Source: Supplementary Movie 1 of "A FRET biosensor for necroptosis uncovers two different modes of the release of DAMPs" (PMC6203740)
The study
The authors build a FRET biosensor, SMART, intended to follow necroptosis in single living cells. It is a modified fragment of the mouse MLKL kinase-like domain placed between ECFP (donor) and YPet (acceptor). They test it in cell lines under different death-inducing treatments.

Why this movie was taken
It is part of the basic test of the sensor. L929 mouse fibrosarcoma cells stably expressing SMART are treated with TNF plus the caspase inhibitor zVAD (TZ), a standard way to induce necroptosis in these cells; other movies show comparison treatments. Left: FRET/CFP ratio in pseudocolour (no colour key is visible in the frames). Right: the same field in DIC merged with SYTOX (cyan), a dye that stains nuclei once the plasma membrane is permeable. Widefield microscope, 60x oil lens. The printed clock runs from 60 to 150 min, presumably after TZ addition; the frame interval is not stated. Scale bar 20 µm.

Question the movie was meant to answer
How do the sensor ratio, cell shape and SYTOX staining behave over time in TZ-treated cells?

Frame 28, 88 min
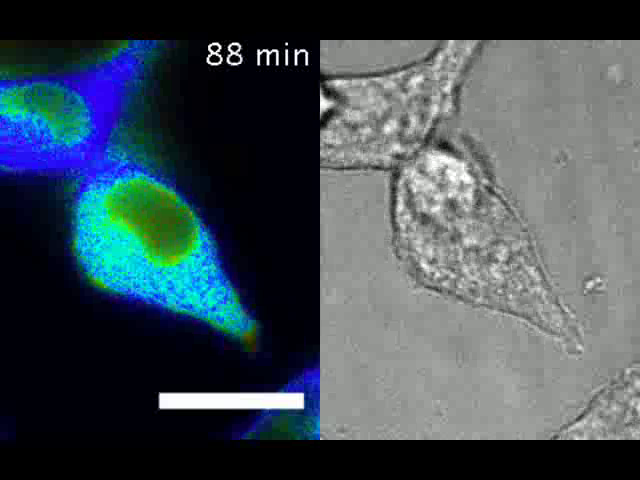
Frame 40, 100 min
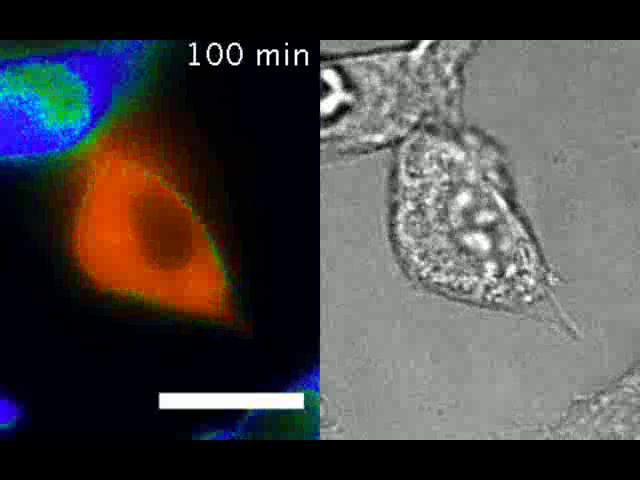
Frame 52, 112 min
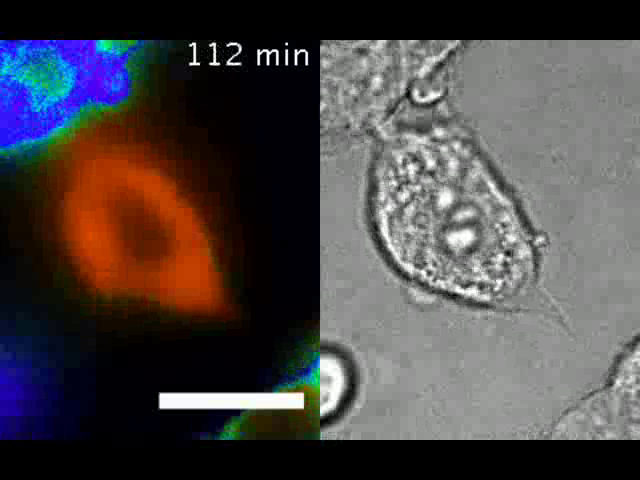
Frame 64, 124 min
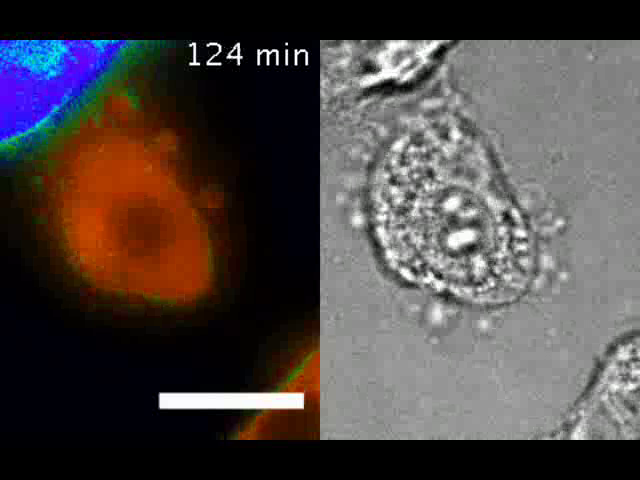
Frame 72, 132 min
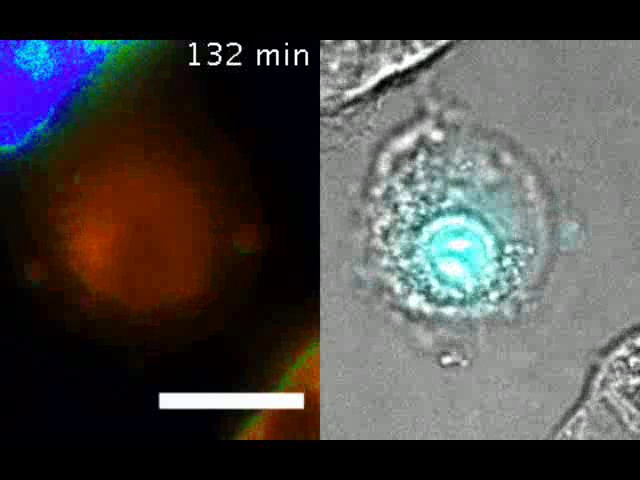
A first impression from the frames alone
Long wait between a completed SMART shift and dye entry, with an outwardly stable cell in between. Seen: the central cell's ratio reaches the display limit at 100 min, and its nucleus first takes up SYTOX at 126 min. In the lower cell the same gap is about 20 min. During it, the central cell mainly draws in its tail and rounds into a smooth oval. Established: MLKL must oligomerise and reach the membrane, and ESCRT-III can shed damaged membrane. Inference: after the sensor response the cell may be in a buffered, possibly reversible state, with repair or a membrane-MLKL threshold setting the time of death. The display limit hides whether SMART is still rising, so a slow continued build-up is an alternative.

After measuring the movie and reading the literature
Sensor levels off before dye entry, already plotted
In one cell dying by necroptosis the reporter stopped rising about 18-20 minutes before dye crossed the outer membrane, a delay that the source paper already plots for that same cell.

In necroptosis MLKL must be activated and reach the plasma membrane before the barrier fails. The first reader saw the SMART reporter reach its top colour long before dye entered the nucleus, and proposed a buffered, possibly reversible wait. The tests which that idea needs, imaging MLKL or CHMP4B with the ratio and rescuing cells after the plateau, cannot be run on these movies.

The order of events is real: colour limit precedes dye in 4 of 4 cells scored. In the central L929 cell the colour limit is at 100 min and SYTOX rises from 126 min. The lower cell has a gap of 20-22 min, the MEF about 35 and the aMoC1 cell about 18-20.

The wait after a finished response is less secure. Figure 3a plots this same central cell unclipped: it is still rising at 100 min, peaks at 106-108 and then drifts down, so the true wait is about 18-20 min, not 26. Among three unclipped single-cell traces with SYTOX, that is the one clear plateau. The MEF trace is flat but noisy, and the aMoC1 trace rises almost until dye. A mean of 11 HT29 cells aligned to SYTOX is flat beforehand, but the mean control L929 ratio in Figure 10d still climbs at 60 min, and the central cell's 45 min from rise to dye exceeds all ten control rise-to-burst times. It may not be typical.

The cell is not quiet either: it shortens, rounds and turns refractile, with no drop in DIC motion, and blebs appear at 124 min just before dye. My dye threshold can be a few minutes late.

The cause is untested. Chmp4b knockdown shortens rise-to-burst time from about 25 to 15 min, but also speeds the SMART rise, so it does not isolate the plateau. Continued MLKL accumulation to a threshold (PMC7305196) fits as well. The authors say how SMART senses MLKL is unknown, so a flat ratio could mean a saturated sensor. The inhibitor control showed no shift in the eight stills viewed, and its published trace does not rise.

Conclusion: a real delay, overstated by the colour scale, and plotted in the source paper for this very cell. A pre-lytic interval is known. Figures 2, 4, 7 and 9 stayed unopened when the calls ran out. Low interest.

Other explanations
1. Display clipping alone. True at 100-106 min in the central cell and about 200-210 in aMoC1; rejected after 106-108 in the central cell, where the unclipped trace is flat to falling. As full explanation of the central-cell wait: 0.03. For the lower cell it cannot be excluded.
2. Sensor exhausted or saturated while membrane MLKL still accumulates to a threshold. For: flat trace; threshold model in PMC7305196; authors say how SMART senses MLKL is unknown and that it does not move to the membrane. Against: nothing measured here. About 0.45.
3. ESCRT-III buffering. For: Chmp4b knockdown shortens first rise to burst from about 25 to 15 min, n=10 each (Fig. 10c). Against: it also makes the SMART rise faster (Fig. 10d), so the saving may lie in the rise, not the plateau. About 0.25; compatible with 2.
4. Late dye detection. For: the Fig. 3a SYTOX line lifts slightly before 124; in aMoC1 my threshold missed faint cyan on debris that is visible by eye, and published SYTOX rises a few minutes earlier than my onsets in MEF and aMoC1. Against: central nucleus at background to 124. About 0.15 as a contributor of a few minutes.
5. Focus or rounding. The cell rounds, but hue and area are steady. About 0.03.

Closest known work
- PMC6203740 (opened; nearest): plots the same cell's ratio and SYTOX and tests Chmp4b knockdown. What is left as new: only naming the plateau as a stage.
- PMC7305196 (opened in passages): HT29, phospho-MLKL accumulates at the membrane to a lytic threshold, with a temporal gap between MLKL phosphorylation and death. Same idea; different cells, stained MLKL, no SMART.
- PMC6551822 (opened in passages): phosphatidylserine exposure and vesicle release before permeabilisation. Same pre-lytic window; different marker, U937 cells.
- PMC9722793 (opened in passages): SMART mice; passages returned do not treat the interval.
- PMC5501695 and PMC9622947 (search abstract only, not opened): phosphatidylserine exposure after pMLKL translocation; review saying ESCRT-III delays death.
- Gong et al. 2017: known to me here only as cited by the source paper and review file.

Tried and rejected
- Recovering the ratio after 100 min from hue: impossible, hue pinned at 18-20; used the published trace.
- Unclipped plateau in the lower cell: no trace, mostly out of view.
- MEF hue after about 164 min: unreliable, the fixed box takes in neighbours; only onsets used.
- DIC motion as a sign of quiescence: no drop in the interval (16-37 units) against 21-26 before it, so it does not support an inert cell; about 40 at 122-126.
- Dye threshold of 25 grey levels: came on 2 min late in the central cell (0 pixels at 126, a check, against a mean of 13) and missed faint debris staining in aMoC1.
- Counting movie 7 as a repeat: withdrawn, it has no SYTOX.

